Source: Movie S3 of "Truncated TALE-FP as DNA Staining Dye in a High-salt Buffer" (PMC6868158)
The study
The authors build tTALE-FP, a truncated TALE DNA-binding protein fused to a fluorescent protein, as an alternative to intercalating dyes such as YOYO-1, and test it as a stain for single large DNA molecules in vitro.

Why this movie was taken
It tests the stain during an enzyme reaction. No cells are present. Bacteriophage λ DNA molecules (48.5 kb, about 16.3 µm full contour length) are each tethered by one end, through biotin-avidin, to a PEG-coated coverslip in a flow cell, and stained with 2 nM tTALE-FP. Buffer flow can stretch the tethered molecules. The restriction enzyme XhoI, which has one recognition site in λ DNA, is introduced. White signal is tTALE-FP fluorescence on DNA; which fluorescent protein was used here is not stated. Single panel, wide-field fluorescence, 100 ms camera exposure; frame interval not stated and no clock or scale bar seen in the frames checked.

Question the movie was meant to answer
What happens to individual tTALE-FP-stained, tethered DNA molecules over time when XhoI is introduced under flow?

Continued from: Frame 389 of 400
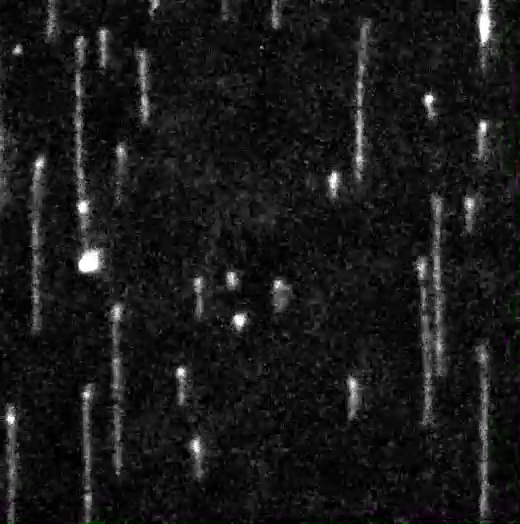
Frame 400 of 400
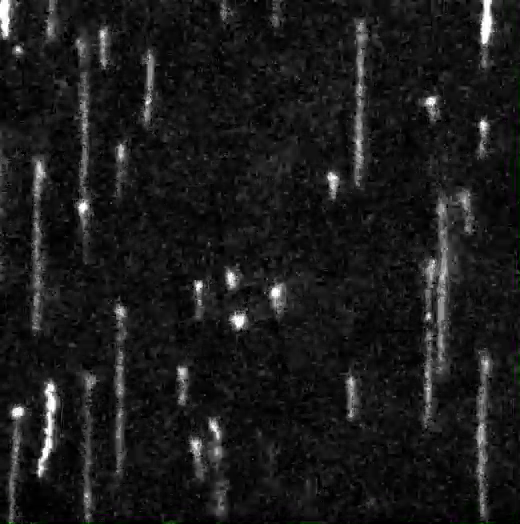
No new XhoI cut is visible in this last stretch: the six wholly visible uncut chains stay near full length and the probable stubs stay short, with only thermal swaying of their free ends. Cutting is therefore still incomplete when the recording ends. One pause in so few molecules fits random waiting times and does not show that XhoI has stopped working.

Free DNA, or aggregate, still passes through. The bright body beside the upper-left anchor is gone at frame 390. A bright strand then lies just downstream of its place and has left by 391, so the snagged body was probably coiled DNA that let go and drew out in the flow; the chain beside it survives. Another bright strand moves up the left side from 397 to 399. By 400 bright strands lie at lower left and upper left, and a patchy one beside the lowest stub. No visible chain shortens to supply them, so they probably came from upstream.

Overall, the repeated stubs near a quarter of full length favour one-site cutting by XhoI, though breakage is not excluded without an enzyme-free comparison. tTALE-FP still marks stubs and uncut chains, so it probably permits cutting without being stripped off.

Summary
Single λ DNA molecules, each held to the coverslip by one end and coated with tTALE-FP, start as thermally writhing random coils (frames 1–11). Flow shifts them downstream and draws them out from about frame 12. The chains blur and nearly vanish around frames 20–26 and return from 27 with their summed signal restored by 28, so focus, perhaps with a recording gap, explains the loss better than stain unbinding. From frame 31, drag balances entropic elasticity: anchors hold upstream, while free ends, where tension is lowest, sway downstream. Uncut chains share one length through frame 86. An even haze rises over about frames 58–80, possibly as new solution arrives.

At frame 87 the first molecule parts into an anchored stub and a departing piece, probably cut by XhoI. Thirteen more follow one at a time, at about frames 107, 129, 133, 176, 189, 192, 207, 224, 240, 281, 292, 303 and 387. Most stubs span about a quarter of full length, as one site near the tethered end predicts. Free DNA or aggregates also pass downstream. At frame 400 six wholly visible chains remain uncut. The frame interval is unknown.

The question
Partly, with strong support. Under flow, individual stained molecules lose their downstream part abruptly and at different times, leaving an anchored stub that keeps tTALE-FP. Frame 76 shows the field before cutting, 86–88 the first cut, 189 six stubs, and 400 a mixture of stubs and intact chains. Several freed pieces are seen moving off beyond a gap, for instance at 87, 133, 224 and 303–304. The repeated stub length, near the 31% expected, favours XhoI cutting at its single site, so the bound stain probably permits digestion. Light damage is less likely, because a related fluorescent-protein stain did not mediate photocleavage (PMC4705684). Without an enzyme-free control I still cannot exclude shear, and without an unstained comparison I cannot say whether tTALE-FP slows XhoI.

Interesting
1. Cutting stays asynchronous and incomplete: of the twenty molecules that end as stubs or uncut chains, ten are cut by about frame 240 and fourteen by the end. Each may wait independently for XhoI, or some sites may be blocked by tTALE-FP. The spread is clear, the cause is not. Fit survival curves at several stain and enzyme concentrations.

2. Four stubs shorten after cutting, while most others keep their length. One drops suddenly near frame 255, and another shrinks steadily from about 285 to a compact spot and never reopens, although intact chains recoil and largely re-extend around 290–330. Weak flow alone does not fit; tips may stick to the surface or be bridged by protein. The shortening is measured, the cause is a guess. Vary the flow and the surface coating and test whether stubs re-extend.

3. Two molecules do not match the common stub. The short upper-left one stays almost two-fifths of full length throughout, and the molecule cut at 281 leaves about a third. They may be broken at other places; the short one may instead be tethered by the other end or still hold an uncut site. This is a guess. Map their sequence with a site-specific probe, or cut with an enzyme that has a different site.

